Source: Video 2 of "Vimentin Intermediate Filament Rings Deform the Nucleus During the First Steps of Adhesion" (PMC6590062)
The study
The authors film and fix cultured human cells, mainly hTERT-RPE1 retinal pigmented epithelium cells, as they re-attach and spread on a surface after detachment, and examine how the vimentin intermediate filament network is arranged and what the nucleus looks like.

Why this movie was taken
To test the role of vimentin filaments. Cells were incubated for 30 min in suspension with 0.5 µM withaferin A, a compound reported to destabilize the vimentin network, then rinsed and filmed during adhesion. A separate movie shows control cells. Two greyscale panels show the same field: left, nuclear stain; right, vimentin (probably mEmerald-vimentin in gene-edited RPE1 cells; the line is not stated for this movie). Epifluorescence, 20x objective. The printed clock runs from 0 to 240 min over 49 frames, about 5 min apart; how 0 min relates to plating is not stated. Scale bar 20 µm. The treatment is not labelled in the frames; the movie was matched by file number, so confusion with the control is possible.

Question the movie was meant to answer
After this treatment, how do vimentin distribution and nuclear shape change over time, and are the two related?

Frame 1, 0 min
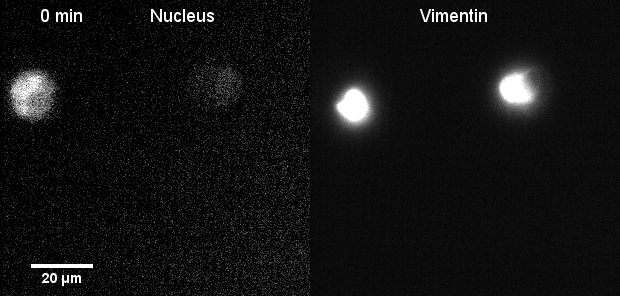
These are probably RPE1 cells, detached and now settling back onto a surface. In a spread cell, vimentin typically forms a long-lived network that cages the nucleus and extends outward, partly along microtubules, while actin and adhesions flatten the cell. On detachment the cell rounds up and the network collapses with it; during spreading it must be carried outward again as the nucleus flattens. Withaferin A, reported to destabilize vimentin, should test whether the packed network itself deforms the nucleus, or whether nuclear shape follows spreading alone.

At 0 min both cells appear still rounded, although their edges are unlabelled. Each holds its vimentin in one compact mass, about 10 µm across, set 5 to 6 µm off the nuclear centre and overlapping the nuclear edge, with no clear extension outward. Rounding alone could pack vimentin like this. So could the drug, which in fibroblasts draws vimentin back toward the nucleus (PMC3376126), so the mass does not show whether these cells were treated. In the second cell the mass has a clear notch on the nuclear side. In the first, the brighter nucleus, about 15 µm wide, is dimmer where vimentin overlaps it. Vimentin probably presses into the nucleus, leaving less chromatin there, but the nuclear outline remains nearly round and a dent along the viewing axis cannot be confirmed. The second nucleus is too faint to judge, and saturation hides individual filaments.

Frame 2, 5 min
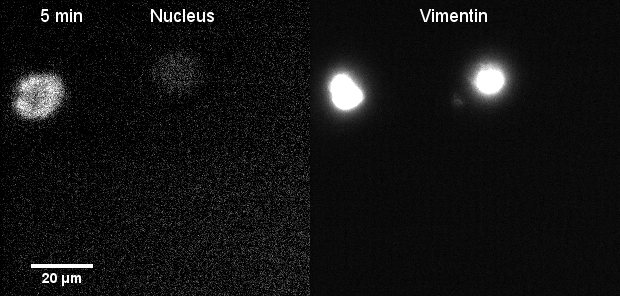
The cells are probably still loosely attached and rolling as they settle. In the brighter cell, the nucleus shifts about 2 µm one way while the vimentin mass moves about 5 µm roughly the other way, bringing the mass from overlapping one edge to almost centred over the nucleus in projection. Opposite shifts fit rotation of a round cell, though the mass sliding around the nucleus is possible. The second cell's nucleus and vimentin travel together about 10 µm, more like drift or rolling than crawling, since no spreading is visible. Its mass now looks round and the notch is gone, probably because it is seen from another angle or focus.

Vimentin remains compact in both cells and has not begun to spread. The brighter nucleus stays roundish, with a mottled, dimmer interior where vimentin overlaps it, compatible with indentation but not proof. A faint vimentin-positive spot about 12 µm from the second mass could be peripheral vimentin or a fragment.

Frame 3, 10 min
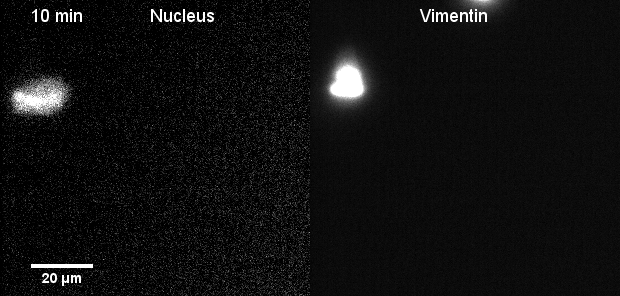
The remaining cell is probably still turning, now showing its nucleus more nearly side-on. The nuclear outline changes from roughly round to an oblong about 18 by 11 µm, while the vimentin mass shifts about 3 µm to lie mainly along one long side. Chromatin signal is strongest in a band on the opposite side and dim where vimentin overlaps. This fits a flattened or cup-shaped nucleus with packed vimentin in its hollow, making indentation more plausible than the earlier round outlines suggested. Real deformation within 5 min, or a change in focus, could also contribute, and contact alone does not show that vimentin causes the shape.

Most vimentin remains compact, but a faint tapered plume now leads from the mass away from the nucleus. It could be a sparser part of the network reaching toward the periphery, newly turned into view, since it appears together with the new orientation; one frame does not show outgrowth. The mass at the field edge is probably the second cell leaving: about 25 µm in 5 min is far faster than typical RPE1 crawling, so it was not firmly attached. The faint spot near it is gone too, so its origin stays unresolved.

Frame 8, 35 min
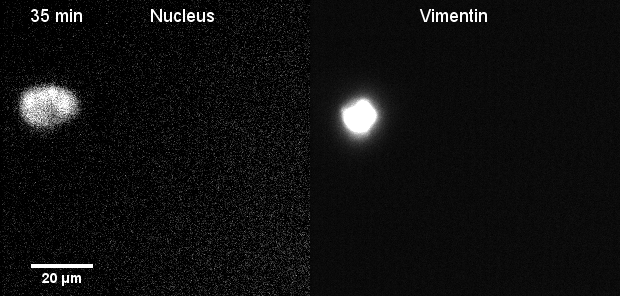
The cell probably keeps rocking or turning in place, held only loosely: its vimentin mass swaps sides of the nucleus repeatedly, while the nucleus drifts only about 3 µm overall. The mass has crossed to the opposite side by 15 min, returns by 25 min, and has crossed again by 35 min.

The nuclear hollow follows it. The nucleus arches over the mass at 20 min, shows a concavity facing the other way, toward vimentin, by 30 min, and at 35 min is a broader oval, about 19 by 14 µm, with dimmer chromatin on the vimentin side. This strengthens the case for a cup-shaped nucleus coupled to packed vimentin. A cup and its contents turning as one unit would explain it without fresh deformation each time, so causation remains open.

Vimentin stays compact, about 11 µm across, with no sustained spreading. A faint plume, already present at 10 min, appears only in some orientations, probably out-of-focus or sparser vimentin.

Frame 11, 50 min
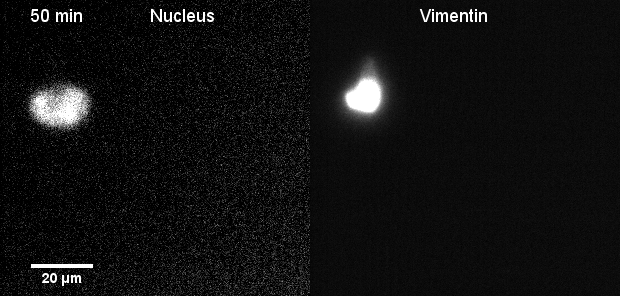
The cell is still not spreading, but its packed vimentin now travels around the nucleus while the nuclear outline hardly turns. Vimentin stays on one long side of the nucleus to 40 min, lies near its end at 45 min and reaches the opposite side by 50 min, sweeping about 165° in one sense. The nuclear long axis stays within roughly 15° throughout. The dim chromatin follows the mass: the nucleus arches over vimentin at 40 min, is dim at the vimentin end at 45 min, and by 50 min shows a shallow notch facing it.

Rolling about the long axis could swap vimentin between the two sides but would not bring it to the end, and in-plane turning would have turned the outline. Thus the mass may be sliding around the nucleus with the dent following it. A rigid cup tumbling in three dimensions is not excluded by an outline alone, but fits this passage less simply.

The faint vimentin plume, about 7 to 9 µm long, reverses with the mass and points away from the nucleus at both 40 and 50 min. It is thus probably a real, sparser extension toward the periphery, hidden in some orientations, rather than mainly defocus. It does not mark new spreading. Delayed adhesion could reflect withaferin A, but one cell cannot show that.

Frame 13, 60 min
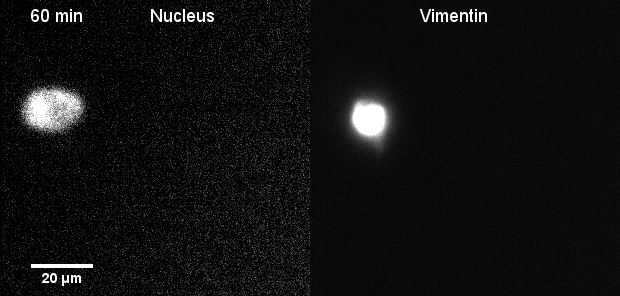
The cell still has not spread, and its packed vimentin keeps circling the nucleus in the same sense as before. The mass passes from one long side, around one end of the nucleus at 55 min, to the opposite long side by 60 min, about 85° per 5 min and always near 4 µm from the nuclear centre. The nucleus meanwhile drifts only 2 to 3 µm. The plume, still attached to the mass, swings with it, as expected of an existing extension being carried round rather than new outgrowth.

The nuclear outline stays an oval of about 20 by 15 µm with its long axis turning by less than 15°, so simple rotation in the image plane fits poorly. Rolling about the long axis also fits poorly, because it would carry vimentin across the middle of the nuclear face rather than round an end. Vimentin sliding around the nucleus fits best, although more complex tumbling remains possible. The notch seen at 50 min is gone, but chromatin remains dimmer on the vimentin side and brighter at the far end. The dent therefore seems to move with the mass, which favours vimentin and a deformable nucleus adjusting to each other over a rigid cup, without showing which drives which. Vimentin remains compact, about 11 µm across.

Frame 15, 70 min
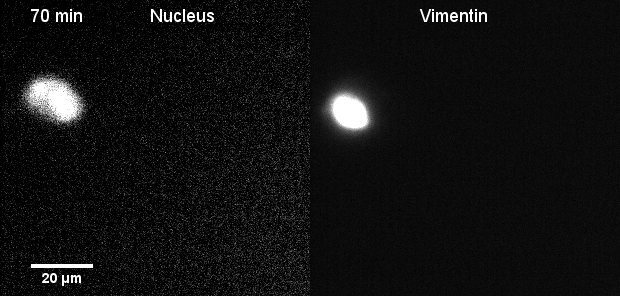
The cell is still not spreading, and over the latest 5 min its nucleus and vimentin appear to rotate together. To 65 min the vimentin mass moves along one long side of the nucleus, from near one end toward the other, while the nuclear long axis turns by less than 10°. By 70 min the mass has swung a further 25° or so and the nuclear long axis has tilted by a similar angle in the same sense, with vimentin still alongside. Unlike the preceding interval, rotation in the image plane now fits well, though movement of vimentin along the nucleus explains the first 5 min better.

The nuclear hollow stays with the mass: the nucleus arches over it at 65 min and shows a shallow notch facing it at 70 min, with chromatin brighter on the far side. This supports a close mechanical relation between hollow and contents, but not which shaped the other.

Vimentin now looks oval, about 13 by 10 µm, lying parallel to the nucleus, perhaps through reorientation. The plume swings the same way and is barely visible at 70 min, probably hidden by orientation or folded in; it has not extended.

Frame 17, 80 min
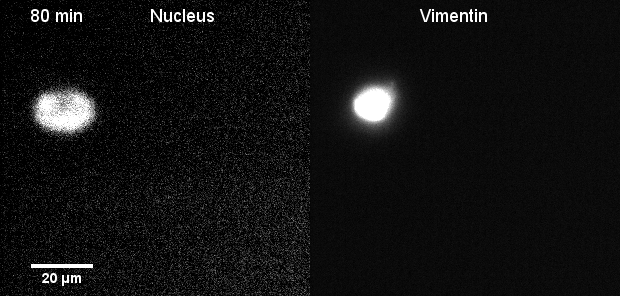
The rounded cell is still not spreading, and its packed vimentin again circles the nucleus with the nuclear hollow following. The mass swings about 120° around the nucleus in the same sense as before, lying beside one end at 75 min and overlapping a long side by 80 min. Dim chromatin moves with it, leaving a brighter rim along the two ends and opposite side, as expected of a cup seen obliquely.

The nuclear long axis meanwhile tilts about 25° in the opposite sense, so the in-plane rotation that fitted the preceding 5 min fails here. Vimentin sliding around the nucleus and taking the dent along would account for both; rolling in three dimensions could too, but a rigid cup would have to keep nearly the same outline while its contents pass an end.

The plume reappears at 75 min, about 6 µm long, then shortens and swings with the mass. It was therefore probably hidden at 70 min rather than lost. Vimentin is nearly round again, about 12 by 11 µm, so its earlier oval shape was probably orientation, not reorganization.

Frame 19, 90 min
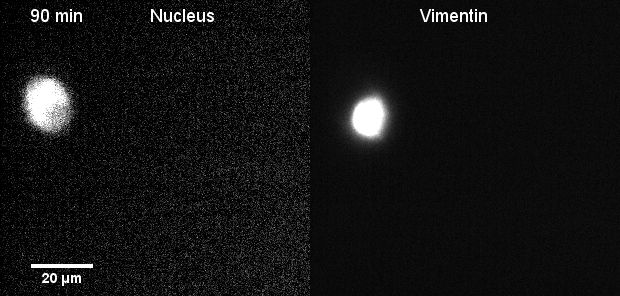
The cell is still rolling without spreading, and packed vimentin and nucleus now turn in the same sense. From 80 to 85 min the vimentin mass swings more than 90° around the nucleus, from its long side to the opposite flank, while the nuclear long axis turns only about 45°. The excess suggests rolling as well as in-plane turning. By 90 min both turn a further 25 to 30°, as a coupled unit would.

Dim chromatin follows vimentin at each step, and the far side of the nucleus brightens, probably because more chromatin lies along the viewing axis there. No notch breaks the outline, so the hollow is inferred from this dim zone, and the question of which shapes the other remains open.

The nucleus shifts about 6 µm and the mass about 4 µm in different directions, consistent with rotation plus slight drift. The plume is about 6 µm long at 85 min, pointing away from the nucleus, and is hardly visible at 90 min: hidden or folded in, not outgrowth. Vimentin remains compact, about 12 by 10 µm.

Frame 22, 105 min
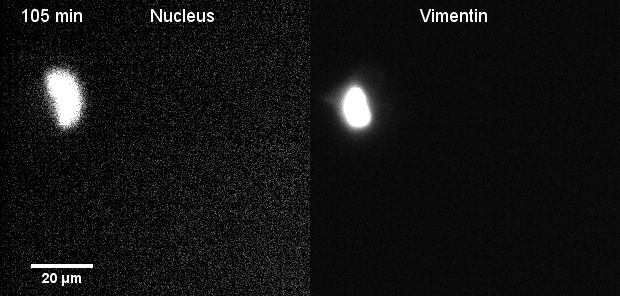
The cell is still rolling without spreading, and it now turns the nuclear hollow into side view. The vimentin mass swings steadily in one sense around the nucleus, roughly 100° in 15 min, and the dim chromatin zone follows it through 100 min.

Between 100 and 105 min the nuclear profile narrows by about 3 µm, to roughly 11 µm, and lengthens by about 2 µm, to roughly 20 µm. It is now a bright, bean-shaped profile, its shallow concavity facing vimentin. The dim zone has vanished, as expected if the thinner floor of a cup is no longer seen through its face and light crosses more chromatin edge-on. This supports the hollow inferred at 90 min. Rapid deformation or defocus could contribute, and which structure shapes the other remains open.

Over the 15 min, nucleus and vimentin each shift 5 to 6 µm in widely diverging directions, which favours rotation about a common centre over drift. Vimentin looks elongated, about 14 by 9 µm, along the hollow, probably a side view. The faint plume again points away from the nucleus, without sustained outgrowth.

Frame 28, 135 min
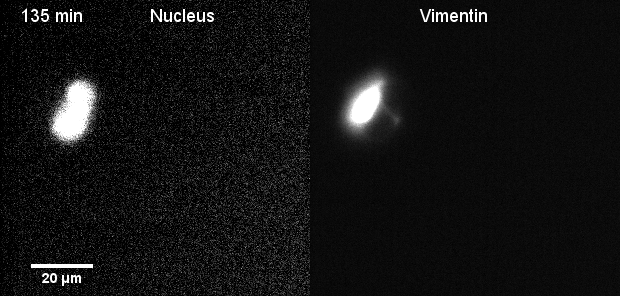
The cell has largely stopped rolling, perhaps because it is attaching more firmly. Vimentin no longer circles the nucleus but stays along the same long side for all 30 min. From about 115 min, nucleus and mass tilt together by roughly 30 to 35°, as one mechanically coupled unit.

The nucleus remains about 20 µm long and narrow, with its concavity facing vimentin, shallowest near 125 min. This persistence makes defocus or brief deformation at 105 min less likely and supports a lasting hollow, though not that vimentin made it.

Sparse vimentin becomes visible across the nucleus: haze from about 115 min, a loop by 125 min, then a strand about 6 µm long that runs from the mass to the far nuclear edge and brightens there to 135 min. At 130 min a slight indentation on that far edge gives the nucleus a waist, and the strand ends within about 1 µm of it, as a thin vimentin bundle wrapping the waist might; by 135 min the indentation has faded although the strand remains. The strand may be early redistribution, or existing filaments coming into view. One end of the mass becomes pointed, and most vimentin remains packed, about 15 by 8 µm, without clear spreading.

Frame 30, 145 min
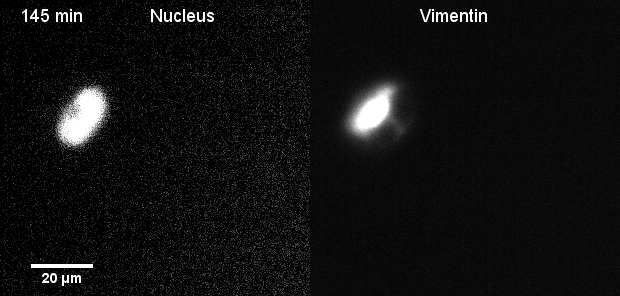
The cell remains largely settled, and its packed vimentin and nucleus still move as one coupled unit: both shift about 3 µm in similar directions and tilt roughly 10° further the same way. A slight roll is probably added, because the nuclear profile widens while staying about 20 µm long.

That roll gives a more informative view of the hollow. The side notch seen at 135 min becomes, by 145 min, a dim pocket facing vimentin and closed by a faint outer rim of chromatin, as expected of a cup seen slightly obliquely rather than a simple bend. Partial filling of the dent could look similar. The opposite indentation is gone, so the waist was probably orientation-dependent or transient.

The sparse strand persists across the nucleus, ending near its far edge with a faint fork, and the mass's pointed end reaches slightly farther out. Some filaments may be wrapping the nucleus or extending outward, but most vimentin stays packed, without clear spreading.

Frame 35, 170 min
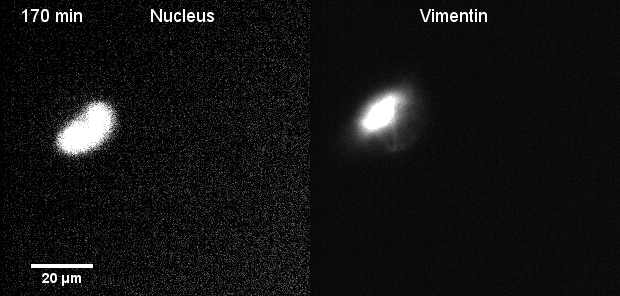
The cell stays settled and turns only slowly, with packed vimentin keeping to the same long side of the nucleus. Over 25 min the nuclear long axis tilts another 15 to 20° in the same sense as before, and the mass's position follows it round. The mass's own long axis, however, turns by only a few degrees, so the two are less rigidly coupled than they looked up to 145 min.

The nuclear hollow also changes view. The rimmed dim pocket lasts to 155 min, fades at 160 min, and by 165 to 170 min is an open, shallow notch facing vimentin. A cup tipping back toward side view explains this best, which favours a lasting cavity over partial filling of the dent. Local reshaping is possible, and what made the hollow remains open.

The vimentin strand shifts along the far nuclear edge: its foot moves about 2 to 3 µm toward one end of the nucleus by 160 min and then stays there. It may slide over the nuclear surface, though slight roll could look the same. Fainter strands and haze join it from 160 min, forming a loop close to the far nuclear edge, while the strand itself blurs by 170 min. This is probably a thin perinuclear cage, either being built from the mass or coming into focus. The mass remains compact, roughly 14 by 8 µm, so vimentin has not clearly spread outward.

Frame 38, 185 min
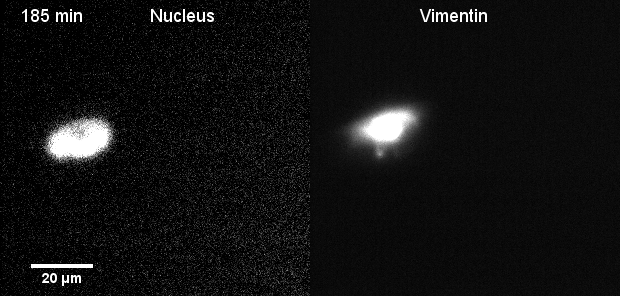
The cell stays settled and keeps turning slowly, now rolling slightly so that its packed vimentin moves back over the nucleus. The nuclear long axis tilts about 20 to 25°, and the vimentin mass turns with it. The separation between their centres shrinks from about 7 to 4 µm. As the overlap grows, the open notch becomes a dim pocket again, faint at 180 min and clear at 185 min, where the mass overlaps it. Pocket and notch thus alternate with viewing angle, which strengthens the case for one lasting, vimentin-filled hollow.

The mass now bulges toward the pocket and tapers at both ends along the nuclear side, reaching about 22 µm including its dimmer tips. This may be modest loosening along the nucleus, or orientation; most vimentin remains packed.

The haze of the loop seen at 170 min fades, but the strand across the nucleus sharpens, its foot near the far nuclear edge roughly doubling in contrast between 175 and 185 min. Vimentin may be gathering into one bundle there rather than building an even cage. Focus or the slight roll could account for part of the change, but the foot holds its place along the nucleus, so it is probably the same strand as before.

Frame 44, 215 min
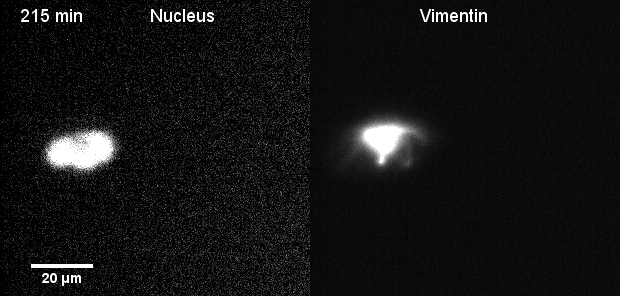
The cell remains unspread, but sparser vimentin now fans out from the packed mass and straddles the nucleus. The existing strand persists across the nucleus, its foot at the far edge roughly doubles in contrast, and by 215 min it is a stout, tapered projection. A second strand ending in a faint spot emerges beside it from about 200 min, and dim arms leave both ends of the mass from about 190 min, curving a few micrometres past the nucleus. Their persistence over several frames makes modest redistribution from the mass more likely than it was at 185 min, although rotation or focus could still reveal existing filaments. Most vimentin stays packed.

The slow turn is no longer one-way: the nuclear long axis tilts back by about 8° to 205 min, then resumes its earlier sense by about 15° to 215 min, while the mass follows only partly. Both shift about 4 µm overall. The pocket becomes a notch facing vimentin, and a smaller indentation opposite deepens from about 0.5 to 0.8 µm by 215 min, within about 1 µm of the strand's foot in every frame. A vimentin bundle may cinch the nucleus there, or lie in an existing groove. This recurring waist weakens the earlier suggestion that it was merely transient.

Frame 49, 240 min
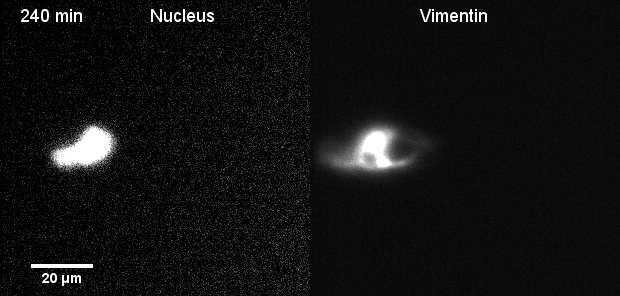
The cell now moves vimentin outward for the first time convincingly, probably because spreading has begun, though its edge is unlabelled. After little change to 220 min, arms lengthen from 225 min at both ends, the brighter reaching about 13 µm beyond the mass and the fainter about 11 µm by 240 min. The densest part of the mass shrinks by about a quarter as the vimentin area grows by about a fifth, so the mass is probably feeding the network. The main strand thickens into a column and broadens at its foot by 230 min. By 235 min vimentin outlines two dim spaces, and by 240 min it joins them along a bright lower rim. Some roll may aid this view. Much vimentin stays packed.

The nucleus becomes more sharply bilobed, its pocket lost from 230 min as one lobe narrows. Each space matches a nuclear lobe, and the column crosses the waist, its foot within about 1 µm of the far indentation. A ring of vimentin around the nucleus, seen edge-on, would look like this column; such rings are described in early adhesion (PMC7590159). This strengthens the cinching idea, though filaments could simply fill an existing groove, and a 20x projection cannot show a closed ring. So opening the network has not yet rounded the nucleus. Late redistribution could reflect recovery after the rinse, but one cell of unverified treatment cannot show that.

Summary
In spread cells, vimentin typically cages the nucleus and extends toward the periphery. On detachment the network collapses, and it must be carried outward again during spreading. Here, one cell left the field by about 10 min, and the other stayed rounded for most of the movie. Its vimentin remained a dense mass about 10 to 15 µm across, lying against a hollow in the nucleus. From 35 to about 115 min the mass circled the nucleus in one sense, more than two turns, with the hollow (dim chromatin, notch or concave side) following it. The circling then stopped, probably through firmer attachment, and from about 125 min a vimentin strand crossed the nucleus from the mass to its far edge. The strand brightened from about 175 min, its foot at a small indentation opposite the hollow, and from 190 to 215 min dim arms and a second strand straddled the nucleus. From 225 to 240 min vimentin opened convincingly: arms lengthened at both ends and bundles outlined both nuclear lobes. The nucleus did not round up; it ended more sharply bilobed. Cell edges are unlabelled, so spreading itself is inferred.

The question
This movie answers it partly. Vimentin stayed compact for over three hours, then began opening into a partial cage (225 to 240 min). The nucleus kept a vimentin-facing hollow, seen at 50, 105 and 145 min, and became bilobed by 240 min. The two are spatially related: hollow follows mass, and the final vimentin column, perhaps a ring seen edge-on, crosses the waist. Cause is not shown, since vimentin may indent the nucleus or fill an existing groove. In breast cancer cells, vimentin gathers at nuclear concavities and removing it restores nuclear shape (PMC11647624), so indentation is plausible.

In the control movie both cells also start with packed vimentin. One opens it from 30 min and has emptied the mass by 75 min, then apparently rounds up and repacks. The other stays packed to about 110 min and opens by 160 to 180 min, with a smooth oval nucleus by 220 min. The filmed cell opened later than either, which fits a delay, but one cell of unverified treatment against two variable controls cannot establish it. Nor does the packed mass reveal drug action: 0.5 µM for 3 h retracts fibroblast vimentin only partly, and recovery from 2 µM takes 6 to 9 h (PMC3376126).

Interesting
First, the vimentin strand and the nuclear waist stay together: from 185 to 240 min the strand's foot lies within about 1 µm of the far indentation. A bundle or ring may cinch the nucleus; actin, microtubules or a pre-existing groove could also explain it. I am fairly sure of the alignment, unsure of cause. Confocal imaging with laser cutting of the bundle, or vimentin-null cells, would test it.

Second, vimentin circles while the nuclear outline keeps its orientation, within about 30° from 35 to 80 min, yet the dim zone stays mostly within 40° of the mass to 105 min. Vimentin may slide over a soft nucleus, taking the dent along, or the cell may tumble in a way projection hides. I am fairly sure of the circling, unsure of the mechanism. Fast z-stacks with membrane and chromatin landmarks would separate these, and plectin or nesprin-3 depletion would test the link.

Third, the nuclear signal rises until about 110 min, when half its area is saturated, then levels off. The brighter control nucleus also rises and levels off, so the drug is an unlikely cause. Dye uptake, focus or chromatin compaction could each contribute. Total intensity from z-stacks with a histone reporter would distinguish them.

